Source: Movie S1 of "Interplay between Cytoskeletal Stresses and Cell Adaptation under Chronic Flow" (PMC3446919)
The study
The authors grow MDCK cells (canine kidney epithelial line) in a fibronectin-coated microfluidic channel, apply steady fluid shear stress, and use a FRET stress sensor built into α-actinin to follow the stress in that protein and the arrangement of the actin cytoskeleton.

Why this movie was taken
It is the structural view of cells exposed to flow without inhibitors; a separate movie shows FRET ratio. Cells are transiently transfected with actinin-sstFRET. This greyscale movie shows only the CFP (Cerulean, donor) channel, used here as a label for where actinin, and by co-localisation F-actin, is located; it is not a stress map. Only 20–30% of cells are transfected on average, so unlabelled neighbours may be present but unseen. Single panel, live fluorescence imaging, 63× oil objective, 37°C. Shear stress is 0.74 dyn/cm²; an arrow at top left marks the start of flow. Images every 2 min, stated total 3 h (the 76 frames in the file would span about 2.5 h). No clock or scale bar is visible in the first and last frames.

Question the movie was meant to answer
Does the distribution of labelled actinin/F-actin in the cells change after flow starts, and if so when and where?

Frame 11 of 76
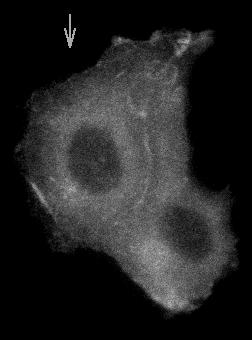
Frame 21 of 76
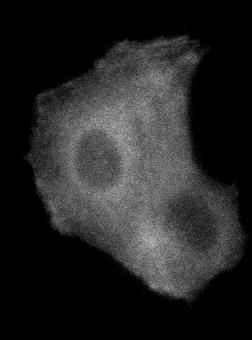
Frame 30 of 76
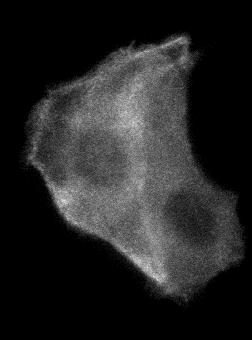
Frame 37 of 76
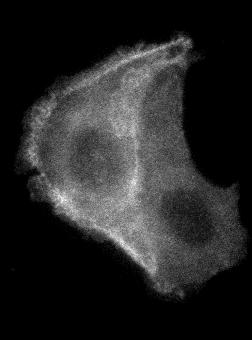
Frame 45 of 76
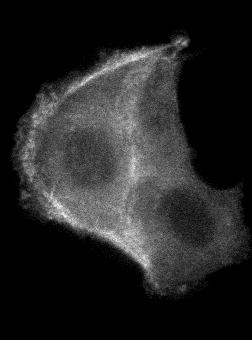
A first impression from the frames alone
The brightness difference between the two cells appears during flow instead of being there from the start. Seen: in frames 1-21 cytoplasm on both sides of the later seam is similar in brightness, and the zone beside the smaller nucleus is among the brightest. From about frames 24-33 the larger cell becomes clearly brighter than the smaller one, with an abrupt step at the seam. A fixed difference in probe expression, which the notes favoured, should have been visible earlier. Inference: the larger cell may contract and thicken, the smaller may thin and spread, or an overlap between them may resolve so that each cell's own signal is unmasked. The bright early zone near the smaller nucleus would fit an overlap.

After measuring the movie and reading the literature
Under flow, one cell brightens beside its neighbour
In the one pair of touching kidney cells that was filmed, the two start out almost equally bright, but about 25 to 45 minutes after fluid begins to flow the larger becomes about one and a half times as bright per unit area, most simply because its outline shrinks while its neighbour's grows and each keeps nearly the same total signal.

What could not be tested comes first. There is one usable pair of cells (1 of 1), no comparable pair in the other movies, and no measurement of cell height. Neither flow as the cause nor thickening as the mechanism is shown.

The observation itself holds. The large cell's mean CFP signal was 1.07-1.12 times the small cell's in frames 1-12 and 1.47-1.54 times in frames 32-40. The step appears first at the upper seam (midpoint frame 24) and last at the lower seam (frame 33), about 27 to 44 minutes after the flow arrow. It rises under every seam shift and threshold tried. It partly fades later and is nearly gone at the middle seam by frames 61-70.

It is not a display effect: noise slope and whole-field total are steady. Focus or height was disturbed at frames 12-14, but most of the divergence came at steady sharpness in frames 24-34, and strong blur leaves a ratio of 1.47.

The simplest reading is a change of shape. From just before flow to frames 34-36, the large cell lost 19% of its area and the small one gained 10%, while totals rose only 8% and 6%. Area accounts for the whole change in the ratio. The large cell's lower-left margin visibly retreats.

Several measurements weaken this. The early seam was drawn by hand along a faint line; if a later seam position is forced on all frames, totals no longer stay constant. More than half of the small cell's growth came before flow. Some margins move the other way, and the signal over the nuclei is uneven. Late in the movie signal shifts from the large to the small cell. I put shape change at about 60%.

Overlap is weaker: it should add light, but the early seam lies beside a dark stripe, and the bright patch near the small nucleus faded before flow while a low-FRET patch stayed. Actinin gathering near the nucleus and seam contributes locally.

The source paper prints the end state (Fig. 2e) and follows only the upper cell, without mentioning the divergence. Shear-induced area loss is known in other cells (PMC5304191, PMC7664694). What remains is a caution: in this pair, CFP brightness may partly report cell shape rather than actin density.

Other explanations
1. Fixed expression difference hidden by display or focus (about 5%): steady gain, steady sharpness from frame 24, and blur cannot hide the ratio. A roughly 10% early difference is present.
2. Resolution of an overlap (about 15%): for it, the dependence on seam position, the bright early lower zone, and the late shift of signal between cells. Against it, overlap should add light, but in frames 9-21 the seam lies in or beside a dark stripe (middle profile about 83 against 110-119 either side, frames 14-16); the bright zone faded before flow and a low-FRET patch stays there all movie.
3. Redistribution of actinin/F-actin in the large cell without thickening (about 15% alone; also a contributor): explains the perinuclear patch and seam bundle, not the retreat of the lower-left margin.
4. Donor dequenching from FRET change (about 2%): the ratio rises with flow (Fig. 2a), which would dim the donor, and the two cells converge (uncalibrated hue proxy 0.45/0.49 to 0.56/0.56).
5. Remainder unexplained (about 3%).
Separate question of cause: spontaneous movement that happened to follow flow onset is about as likely as flow (50%), given the small cell's growth before flow.

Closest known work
Nearest: PMC3446919 (source, opened): the same pair; contraction, then peripheral actin. Left as new: the brightness divergence and its match to area.
PMC5304191 (passages opened): 20 dyn/cm2 for 30 min reduces smooth muscle cell area to 0.46-fold, ROCK-dependent. Same: area loss under shear within about 30 min. Differs: cell type, much higher stress, no paired neighbour.
PMC7664694 (abstract and passages opened): pulsating flow reduces osteoblast area and volume and raises perinuclear F-actin. Differs: volume falls, no paired neighbour.
PMC6893293 (passages opened): Ca2+ uncaging in single Drosophila epithelial cells makes the target cell contract and tests tension on its neighbours; no flow.
PMC6235569 (not opened, abstract only): sheared epithelial sheet with oscillations; different loading.
None of 10 searches returned a paper on reciprocal area change with conserved probe content in a cell pair under flow; the search covers titles and abstracts only.

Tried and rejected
Display rescaling or saturation. Focus change as sole cause. Mismatch with Movie S2: the same frame number was the best mask match in 16 of 16 sampled frames. FRET as a marker of an early overlap: no clear step before flow; a low-FRET strip on the small-cell side appears only after about frame 21-25, so it cannot date the boundary. Static and Gd3+ movies as pair controls: 0 usable pairs. Nuclear-overlay signal as independent proof of thickening: too uneven, kept only as weak support.

